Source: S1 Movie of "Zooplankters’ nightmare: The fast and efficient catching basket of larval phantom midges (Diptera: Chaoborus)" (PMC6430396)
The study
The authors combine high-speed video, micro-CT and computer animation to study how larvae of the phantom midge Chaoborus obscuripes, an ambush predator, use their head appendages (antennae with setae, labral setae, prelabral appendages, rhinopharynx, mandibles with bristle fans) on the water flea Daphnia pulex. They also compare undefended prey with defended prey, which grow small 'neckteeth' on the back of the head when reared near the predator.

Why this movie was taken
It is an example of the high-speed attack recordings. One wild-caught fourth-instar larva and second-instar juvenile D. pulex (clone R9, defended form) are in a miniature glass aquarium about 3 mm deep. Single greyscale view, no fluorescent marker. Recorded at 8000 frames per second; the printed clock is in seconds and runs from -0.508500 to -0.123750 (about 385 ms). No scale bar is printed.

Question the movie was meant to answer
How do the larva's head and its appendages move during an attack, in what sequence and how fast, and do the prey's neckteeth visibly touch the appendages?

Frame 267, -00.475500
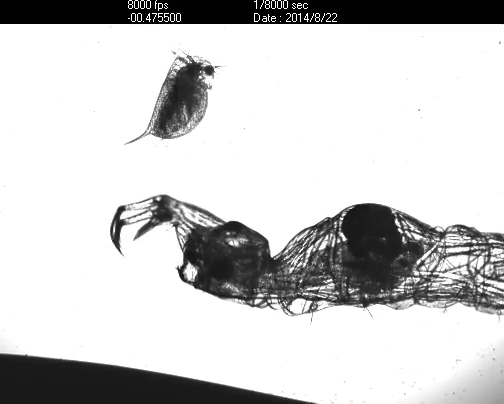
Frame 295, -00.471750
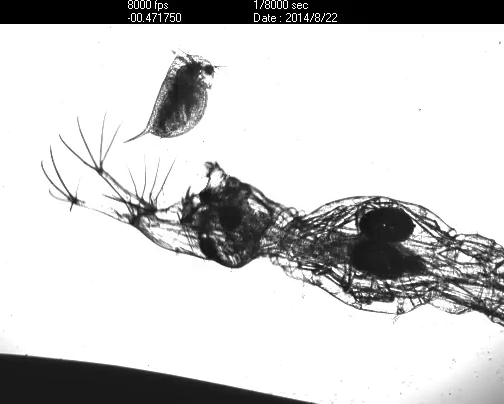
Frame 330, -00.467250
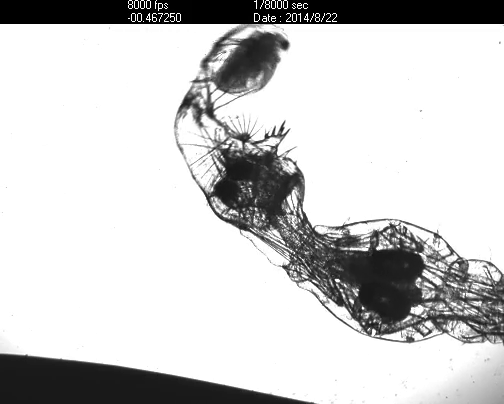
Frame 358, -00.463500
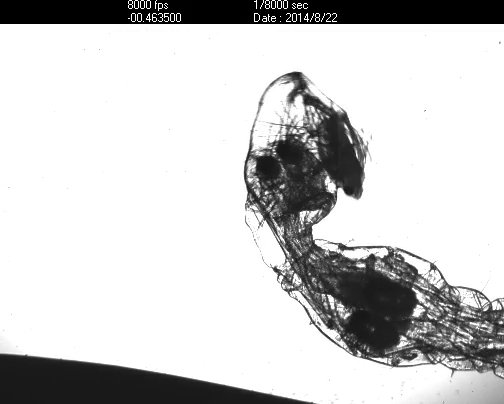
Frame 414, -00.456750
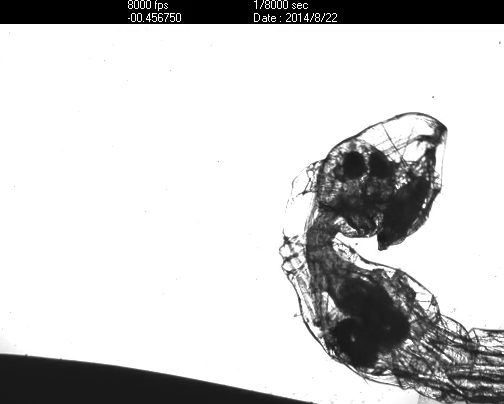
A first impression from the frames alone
The larva aims by axial torsion: a roughly half-turn roll of the head, a smaller roll of the thorax, then ventral flexion at prey on its dorsal side. Seen: at rest the mouth faces away from the Daphnia. Within about 9 ms of the head starting to turn, the mouthparts face it. The thoracic air sacs go from one above the other to clearly side by side, so the thorax rolls too, apparently less than the head. Only then does the neck bend toward the mouth side and carry the basket onto the prey. Inference: the body twists like a wound rod, with the head leading, so the capture hemisphere can include the dorsal side without a dorsal bend. The background describes appendages and does not mention this trunk component. How a limbless larva in open water obtains the counter-torque is unexplained; counter-rotation of the abdomen or the tail fan acting as an anchor are possibilities, and both are out of view.

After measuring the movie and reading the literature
Midge larva rolls, head first, to strike
In the one filmed strike available, a phantom midge larva rolled its head by roughly 145 degrees in about 10 thousandths of a second, with its thorax turning later and less, and then bent its mouth side onto a water flea above its back; the paper already states the roll and bend, but not the twist between head and thorax.

What could not be tested comes first: there is one strike, one larva and one view. The paper's other two movies are head animations, the tail is out of frame, and nothing here shows whether the movement recurs or what drives it.

A phantom midge larva lies with its mouth side down while a water flea sits above its back. The catching basket opens on the ventral side, so the larva must turn over before it can strike.

It does. At rest the head is in side view, one eye visible, antennae pointing away from the prey. From about frame 223-229 the second eye slides out from behind the first. The eyes are farthest apart near frames 271-277 and close up again, with the mouthparts now facing the Daphnia. Taking the maximum as the true spacing, the head has rolled about 56, 119 and 142 degrees at frames 265, 289 and 301, then holds near 145-155. The head also swings somewhat out of plane midway, but it ends pointing the same way, upside down, which yaw alone cannot do.

The thorax has its own marker, the paired air sacs, which overlap at rest and separate as it turns. They give about 27, 60, 74 and 106 degrees at frames 265, 289, 301 and 355. In all five sampled frames from 277 to 301 the head is at least about 50 degrees ahead, whichever eye spacing or sac measure I used. Before that the lead is less secure: on the least favourable combination it is between -2 and +14 degrees. The front abdomen also rolls, in a sense I could not determine. Flexion toward the prey starts before the head roll is complete.

So the first reader saw correctly, with corrections. But the central idea is in the source paper, which says the basket is oriented 'by rotation of the whole larva along its body axis and a bending movement of the head towards the thorax'; its Fig 4 is this recording. What is left is the uneven part, the head leading the thorax, which the authors do not describe or measure. Related behaviour is in print: Toxorhynchites larvae twist the head in strikes, and Chaoborus 'spins' about its body axis are scored as routine.

'Wound like a rod' goes too far: stored twist, neck muscles and the source of counter-torque are untested, and the 3 mm chamber may matter. The authors' 48 deposited recordings could show whether the head lead recurs and depends on prey bearing.

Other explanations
1) Mainly yaw out of the image plane. For: eye-to-rostrum-tip distance seems shorter in mid-roll (about 62-67 px at 271-283 versus about 90 before and after, my reading of), so there is some out-of-plane swing or pitch. Against: by frame 301 the head is full length, pointing the same way, upside down. As main motion 0.03; as a transient addition 0.7.
2) Rigid roll of head and thorax together (the paper's 'whole larva'). For: thorax and visible abdomen roll too; with sac offset alone and a large eye spacing the early difference (241-271) nearly vanishes. Against: a rigid roll predicts eye separations of 23.6 px at frame 265 and 50 px at 301, but 43 and 32 are observed, and the mismatch keeps its sign with 56 or 60 px spacing. Tilt bias on each angle was not measured. 0.12.
3) Passive rotation by flow or wall contact. Against: motion begins at the head while the Daphnia is motionless. The chamber is narrow (3 mm) and the tail unseen, so wall contact could help. As driver 0.03; as an aid, open.
4) Sacs deform rather than roll. Against: the pair also moves from 29 px off the midline to across it. 0.05.

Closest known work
Nearest: PMC6430396 (source, opened): same roll plus flexion, stated in words; differs in calling it whole-larva rotation, with no angles and no head lead. PMC9661258 (opened by word search): Toxorhynchites amboinensis strikes 'often involved a great deal of both body arching and head twisting' (detail credited to Linley 1990), and in Sabethes the head and posterior segments rotate so the ventral head meets the prey; same kind of aiming in other predatory fly larvae; different species and strike mechanism, and no head/thorax roll angles in the passages read. PMC7000769 (opened by word search): in Chaoborus obscuripes a 'spin' is scored as a full 360 deg turn around the body axis, so rolling is a recognised movement; not tied to strikes. Not available to me: Linley 1990, Schremmer 1950. Searches found no measured head-thorax torsion in a Chaoborus strike. Left as new: the size and timing of the head lead, in one strike.

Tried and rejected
Automatic sac segmentation failed once sacs and gut merged, so sac limits were read by eye from enlarged frames; automatic eye blobs worked for frames 193-259 and agreed with hand reading, but lost the upper eye at 265. Robustness test with three eye spacings and sac separation or offset alone: the large lead at 277-301 survived, the early lead did not in the worst case. Abdominal kymographs show structures crossing, hence roll, but transmitted light cannot tell near from far surface, so counter-rotation could not be tested. 'Half turn' reduced to about 145 deg; 'only then' changed to overlapping. The return unroll (frames 445-1147) was viewed but not measured because head and thorax overlap.

